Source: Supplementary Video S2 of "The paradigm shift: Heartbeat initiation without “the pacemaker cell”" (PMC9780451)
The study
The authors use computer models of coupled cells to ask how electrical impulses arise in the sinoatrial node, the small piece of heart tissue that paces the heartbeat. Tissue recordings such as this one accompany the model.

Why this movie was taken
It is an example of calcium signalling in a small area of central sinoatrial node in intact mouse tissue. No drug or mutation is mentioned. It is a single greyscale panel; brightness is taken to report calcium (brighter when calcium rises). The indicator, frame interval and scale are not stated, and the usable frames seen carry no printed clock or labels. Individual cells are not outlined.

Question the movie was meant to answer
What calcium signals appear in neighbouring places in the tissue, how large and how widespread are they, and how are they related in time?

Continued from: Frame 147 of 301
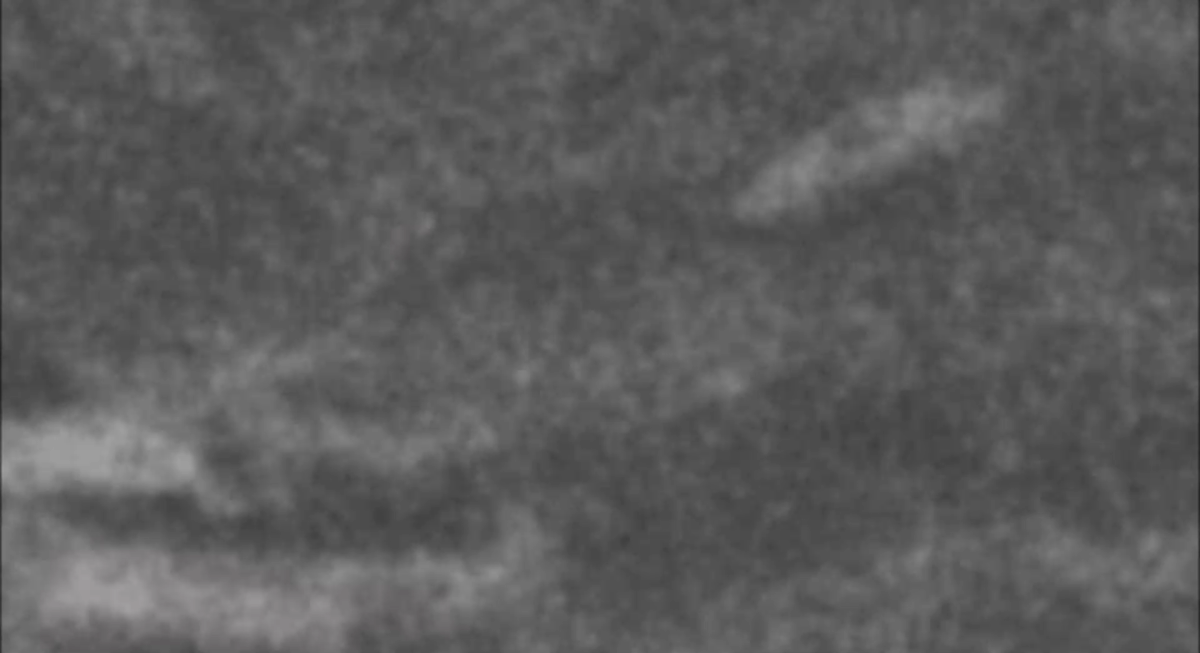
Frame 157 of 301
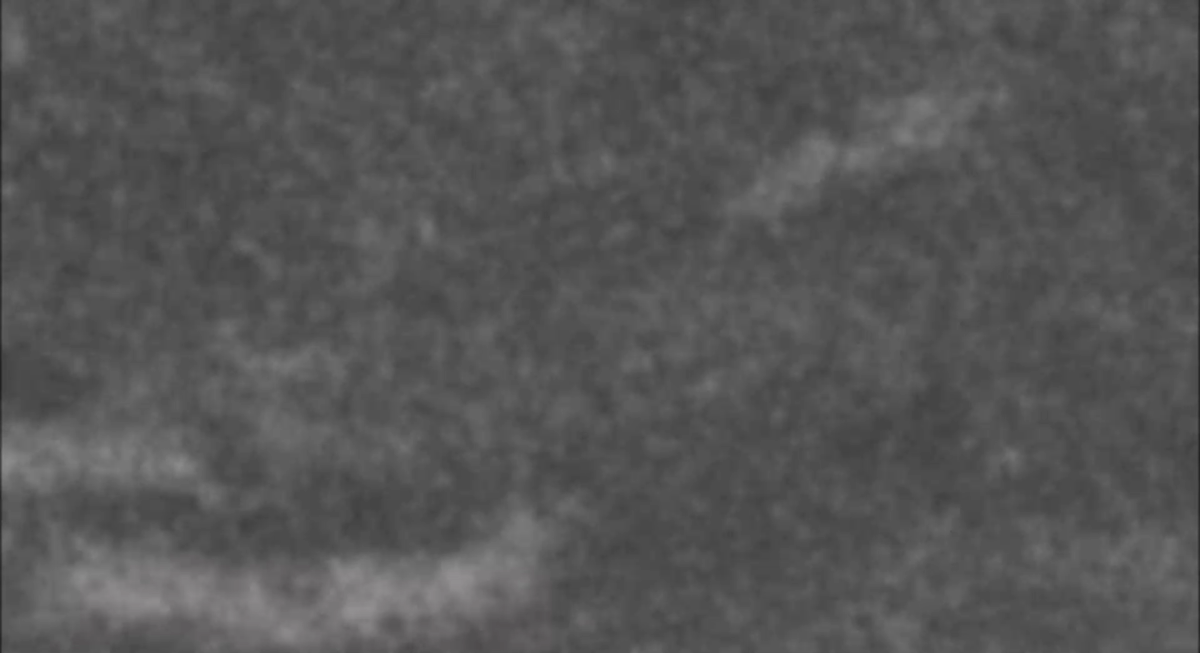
The third round has peaked and the cells are now removing calcium. The left region and the spindle-shaped cell were strongest a few frames after the last view, then faded in place along their lengths, again without a retreating front. The weaker outer lower-right site peaked at about the same time and, like them, has now fallen to roughly half.

The long band is now brighter than the left region. Its near part decays only about a frame later than the left region, but its far part still holds most of its signal and now exceeds the near part, although their rises were within about a frame of each other. A longer release or slower SERCA or exchanger removal there is the likelier cause, which again favours two cells end to end.

The spindle fades evenly from end to end, so its decay gives no sign that it is a pair.

The left streak's inner end still stops at a small dark spot, with only a faint tail curving below it, consistent with a border at a non-responding or unloaded cell.

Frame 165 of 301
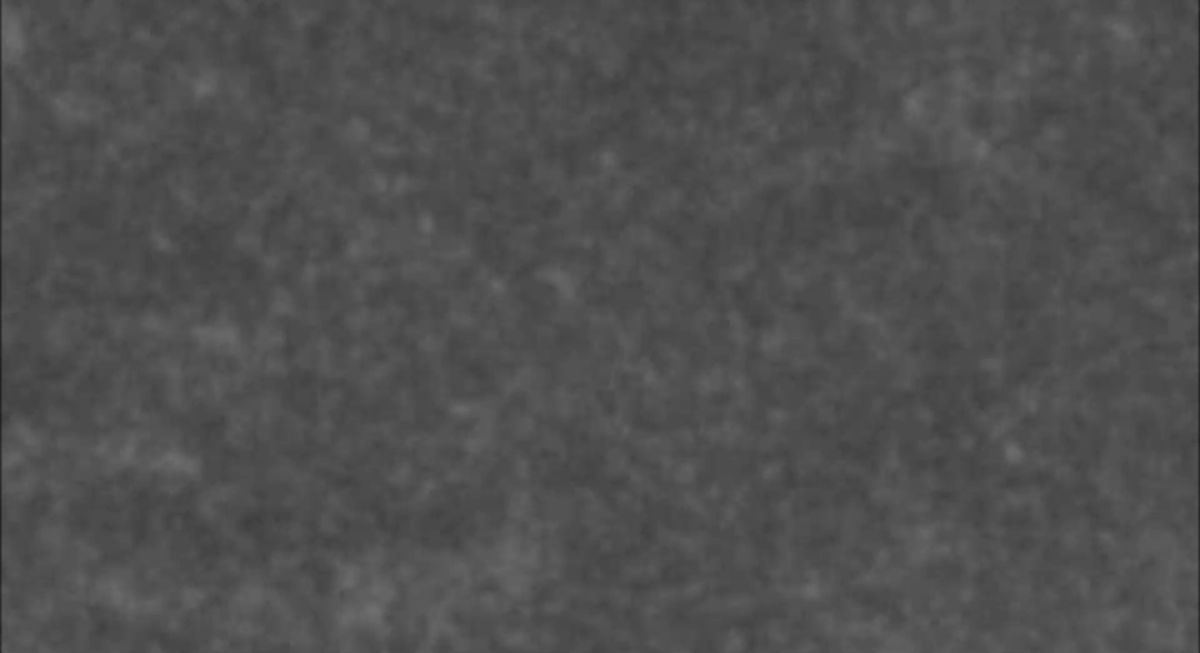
The beating cells have almost completed their third return to diastolic calcium, within about eight frames. The spindle-shaped cell and the left region fade into the background first, again in place and without a travelling front. This fits SERCA and the sodium-calcium exchanger clearing calcium throughout each cell.

The long band once more splits as it clears. Its near part sinks first, while the far part stays visible beyond an abrupt step, falling to half about four frames later, then nearly vanishes too. The step has recurred in each decay so far and is probably a real border between end-to-end cells, though compression may sharpen it. The far part's persistence points to prolonged release or slower removal there.

While these cells fall silent, the small site at the field's edge is lit again, peaking near frame 163. Its peaks have come about 70 frames apart, against about 55 for the beat, so it matched the second beat but missed this one. It may be a cell or release site that keeps its own time; in intact node, other work found many cells firing at their own rates beside a synchronous majority (PMC9091312). Elsewhere no focus is growing.

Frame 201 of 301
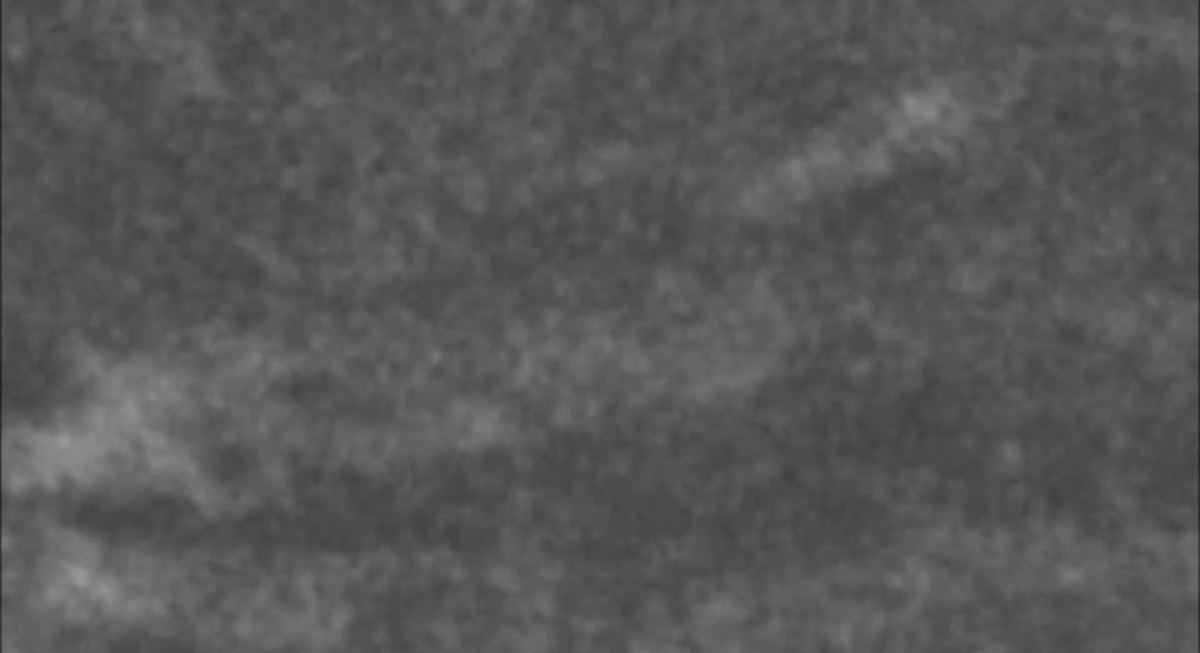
The node has begun a fourth round, and local calcium release again comes first. After a near-complete quiet, a faint focus at the inner, upper side of the left region appeared near frame 180, and within about four frames a central patch, a lower-right patch and a spot at the near end of the long band were also active. All then strengthened over a dozen or more frames, the left focus staying compact. Such long-lived foci are unlikely to be single sparks; repeated diastolic ryanodine-receptor release or one cell's slow transient would fit.

From about frame 199 signal spread widely. The left region filled outward and downward, the band's near part rose, and the spindle-shaped cell lit along its length within the same frame or two, 56 frames after its last firing. This step probably marks action potentials.

The band's near end was active some 18 frames before the lower left region filled, across the still-dark strip, suggesting separate initiation. Its far part has only begun to rise. The centre remains weak and diffuse, having gained well over half of its signal before the beat.

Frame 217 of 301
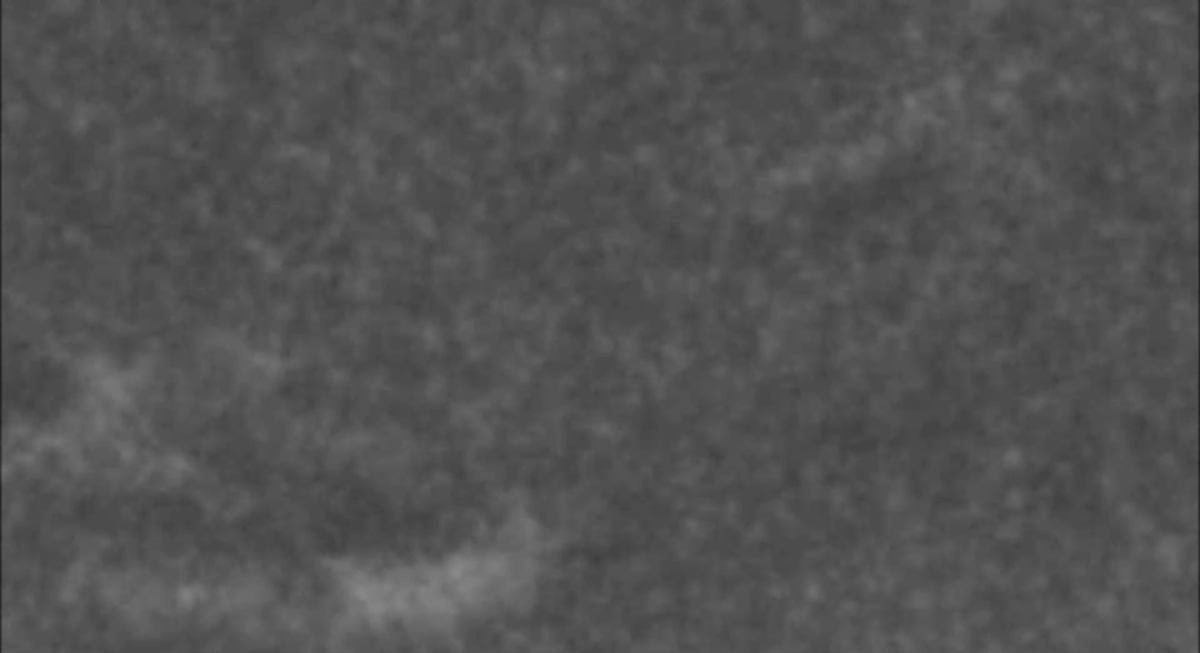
The node has completed a fourth transient, with neighbouring cells rising together and clearing separately. Within about three frames the left region, spindle-shaped cell and long band all brightened strongly, and a weaker lower-right patch joined them. All then faded over roughly ten frames. This fast rise and slower fall again fits action potentials triggering release, followed by SERCA and sodium-calcium exchanger removal.

The band's far part rose about one and a half frames after its near part, its clearest lag so far, and peaked several frames later. But its fall lags by five or six frames, and it now outlasts every other beating site. The decay lag again exceeds the onset lag, which weakens late activation as the whole explanation and favours slower removal or prolonged release. The abrupt step between the parts has appeared in every decay, so two end-to-end cells are likely.

The left region's upper projection outlasted the streak below it, perhaps as another cell. A thin signal curved around the dark spot toward a weaker central streak, so the spot may be a non-responding cell that pacemaker processes skirt. The strip above the band stayed silent.

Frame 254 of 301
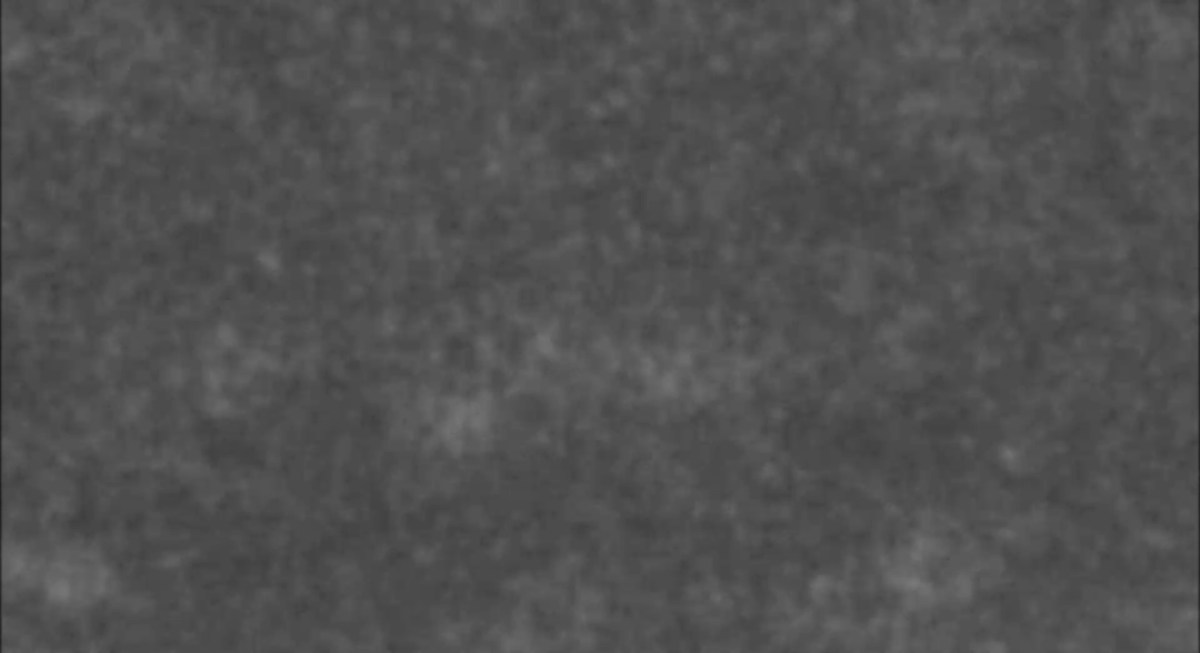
The beating cells went quiet and a fifth round has begun, led this time by the centre. The long band's far part cleared last. In the silence that followed, the small site at the field's edge flashed alone, peaking near frame 230, about 67 frames after its previous peak and roughly midway between beats. It is too far out of phase to be driven by this beat, so it probably keeps its own slower rhythm; only part of it lies in the field.

A faint focus at the inner, upper side of the left region lingered without growing, while the central streak appeared near frame 240, lengthened and strengthened, and the lower-right patch then joined it. Now the central streak has become diffuse as a compact spot rises at its left end and another at the near end of the band.

The spot beside the streak could be calcium-induced release recruiting the next site, or a separate cell; only a weak signal joins them. The band's near end is again active before the left region fills, supporting separate initiation. These signals are probably diastolic ryanodine-receptor releases. The spindle-shaped cell has not clearly fired, so local release is ahead of the wider transients.

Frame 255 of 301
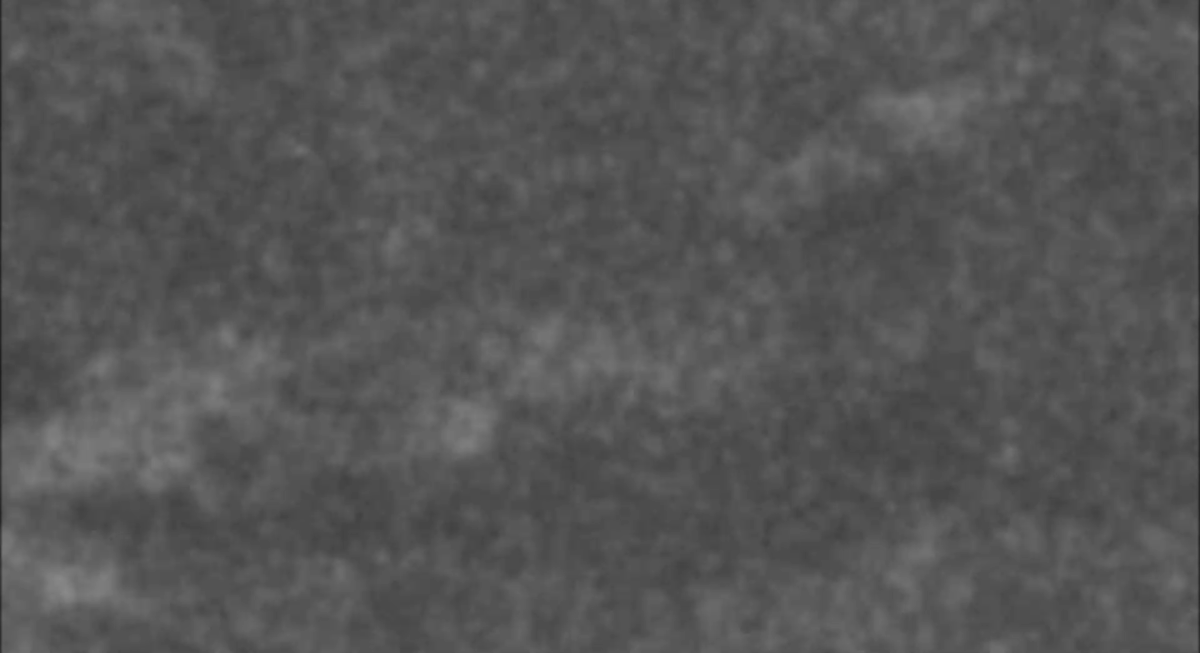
The wider transients of the fifth round have begun, apparently as a common electrical event rather than a calcium wave. Within one frame the left region filled across most of its extent, the spindle-shaped cell lit along its length, strongest toward its outer end, and the long band brightened from its near end into its near part. The spindle fired on schedule: its onsets have recurred at intervals of 53 to 57 frames across five rounds, while the leading focus has varied. The pacing therefore looks steadier than any one release site.

Activity did not visibly sweep from the early central focus into these cells. The left region in particular had shown almost no early release this time, yet it rose as fast as before. The compact spot beside the central streak persists, and a dim gap still separates it from the left region. Action potentials passing between weakly coupled cells could recruit distant sites this quickly; a fast wave cannot be excluded at an unknown frame interval.

The band's far part has barely begun to rise, and the strip above it stayed dark. At the lower right, early release simply continues while the outer patch starts to rise with the beat.

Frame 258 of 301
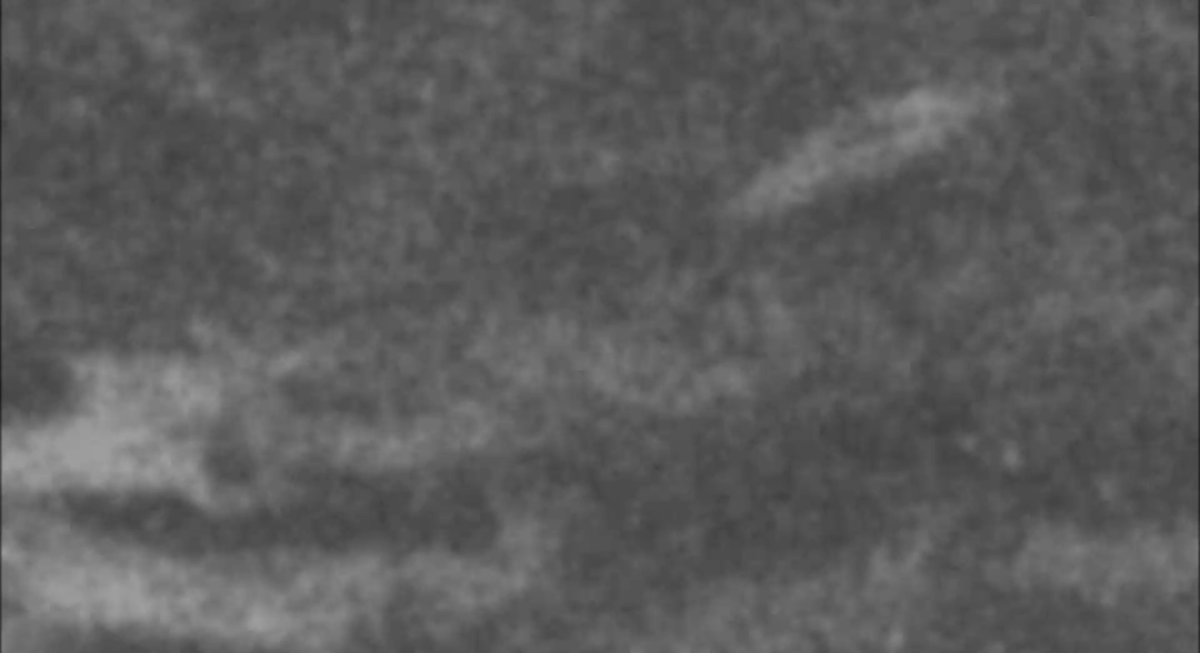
The pacemaker cells are now in the upstroke of the fifth transient. The left region, spindle-shaped cell and long band rise within about three frames, again fitting action potentials that trigger ryanodine-receptor release in weakly coupled neighbours. The spindle evens out along its length, so its inner end has caught up with the outer.

The band's signal moves from its near end, already active before the beat, along the near part over about two frames. The stretch just beyond the step reaches half of its maximum about a frame later still, but the upturned tip rises with the near part, so activation does not simply run from one end to the other. That suits two cells activated almost together better than one wave.

The compact central spot has drawn out toward the left region and dissolved into a weak streak reaching the dark spot, filling the dim gap. This could be release travelling along a thin process, or a separate cell joining in. The dark spot and strip remain unresponsive. At the lower right, the inner and outer patches both rise modestly with the beat.

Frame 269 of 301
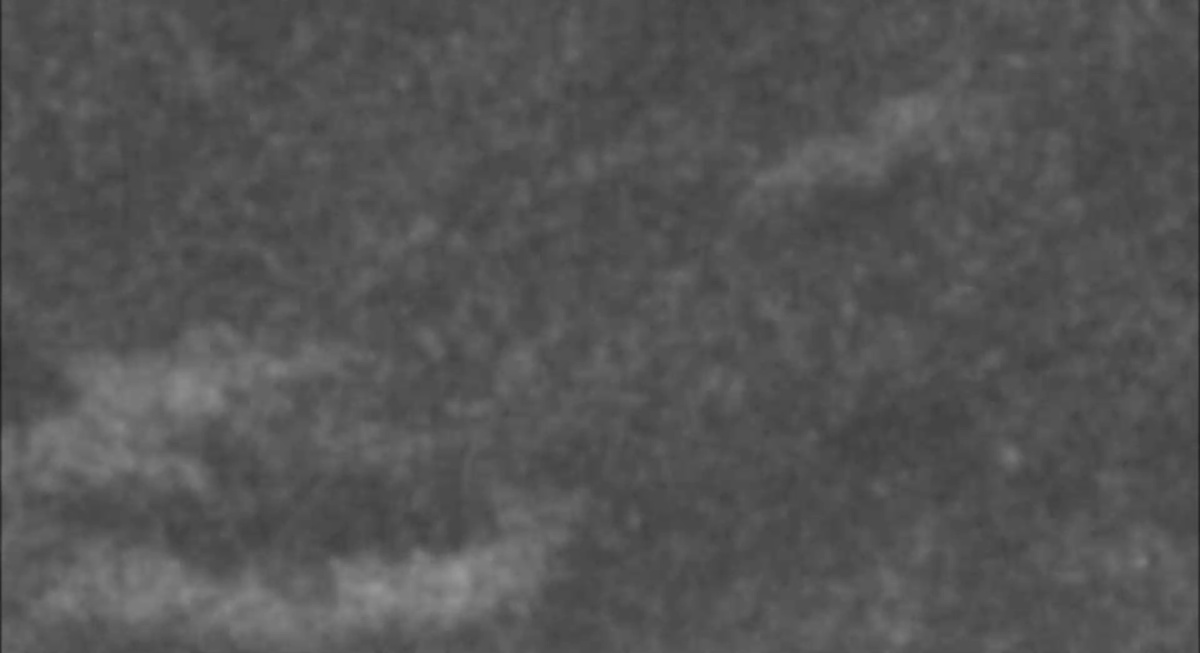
The fifth transient has peaked and the cells are clearing calcium, probably through SERCA and the sodium-calcium exchanger. The left region and spindle-shaped cell held near their maximum for about five frames after the last view, then dimmed in place over the next six, with no retreating front.

Clearing again separates neighbours. In the left region, the lower streak was the stronger at the peak but has now sunk below the patch above it. This resembles the fourth round, so two cells with different decay are likely. The long band's far part outlasts its near part beyond an abrupt step, as in every earlier decay. It falls about four frames after the near part but rose only about one frame after it, so slower removal or prolonged release contributes more than late activation.

The spindle dims along its whole length together, which suits one cell or a closely matched pair. The streak beside the dark spot and the lower-right patches stayed weak, yet they have kept about the same fraction of their signal as the strong sites. The shared beat thus equalises timing more than response size. The strip above the band never responded.

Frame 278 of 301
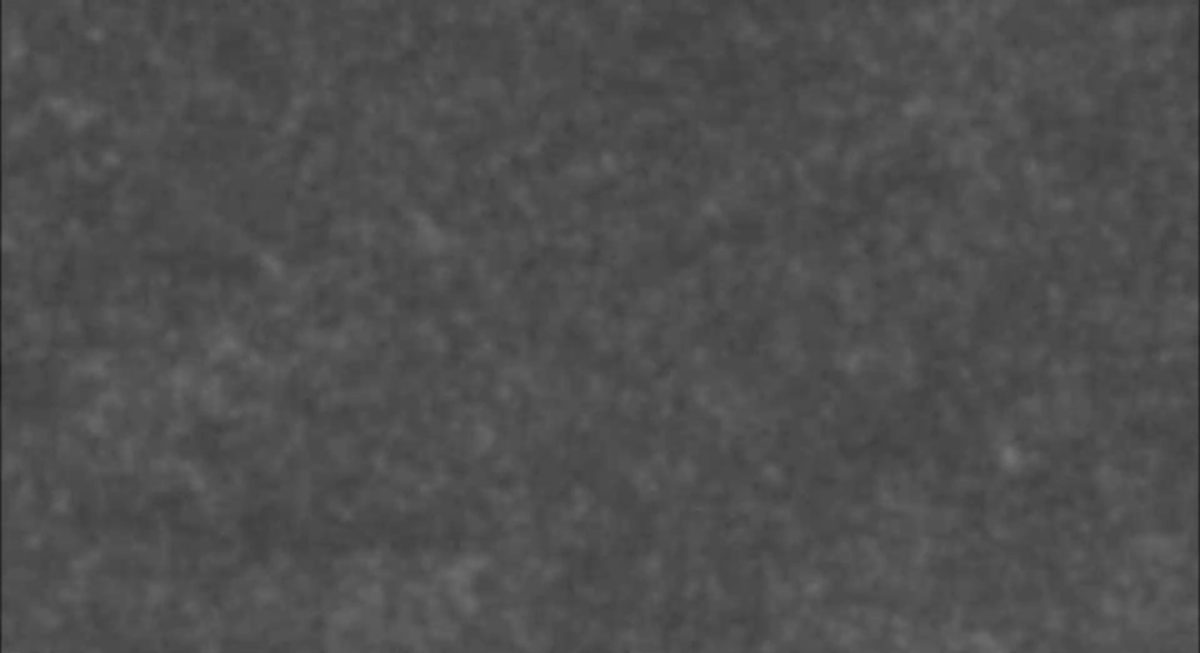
The pacemaker cells have now brought calcium almost back to its diastolic level, ending the fifth transient. The spindle-shaped cell sank into the background as a whole, its two ends reaching baseline within a frame or two of each other, as one cell or a matched pair would. The left region dimmed slightly more gradually and in place, its upper patch and lower streak becoming too faint to separate.

The long band's far part again cleared last, holding a visible step against the already faded near part for several frames, then dropping to a trace. SERCA and the sodium-calcium exchanger probably finish this removal while the stores refill.

A tiny spot to the right stayed lit while its neighbours cleared, so it is more likely trapped dye than cyclic release. No focus is growing yet. At the spindle's interval of about 55 frames, its next firing would fall after the recording ends, though early local releases could still appear.

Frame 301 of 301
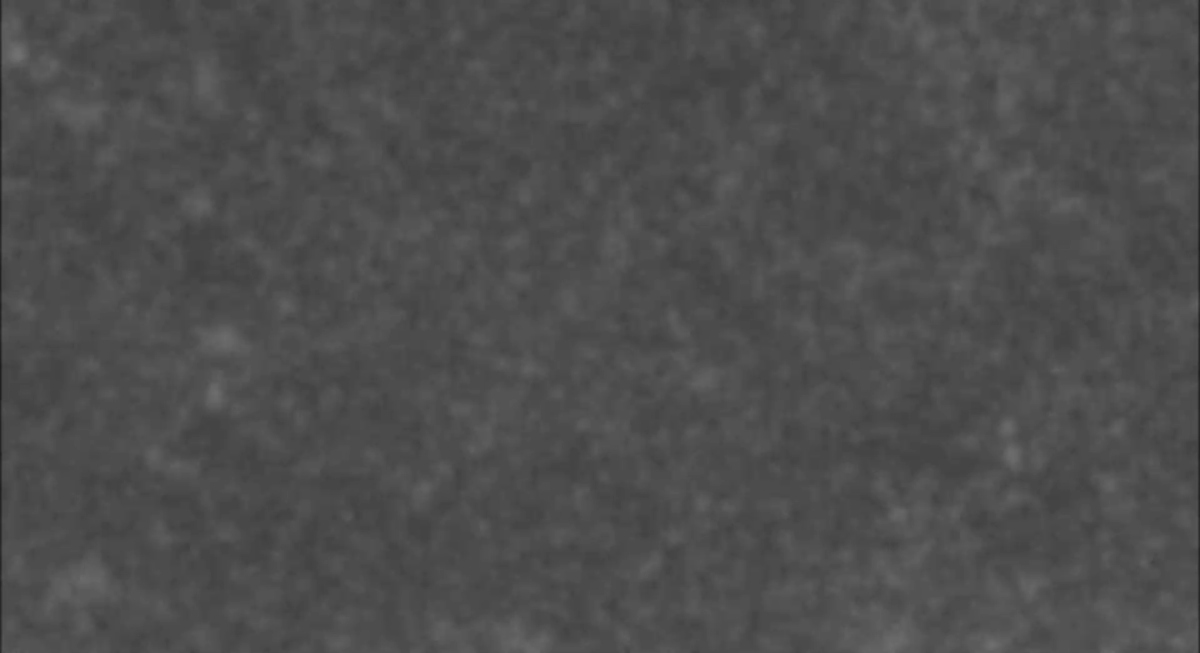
The pacemaker cells are in the quiet phase after the fifth transient, with calcium near its diastolic level. The long band's last trace is gone, and the left region keeps only faint mottling in place. The stores are probably refilled, but no cell fires and no streak forms.

Two small signals break the silence. The site at the field's edge lit once more, weakly, peaking near frame 294, about 64 frames after its last peak and again between beats, which supports a rhythm of its own. In the last three frames a compact spot also grew at the near end of the long band, where early release preceded the last three beats. It is probably the first ryanodine-receptor release of a sixth round. Faint spots in the left region are no stronger than noise.

At the spindle-shaped cell's interval of about 55 frames, it would next fire near frame 310, so a focus about ten frames ahead fits the earlier pattern. Whether the beat would still arrive on schedule, which would test how much it depends on these releases, lies beyond the recording. The small spot at the right stays fixed, still fitting trapped dye.

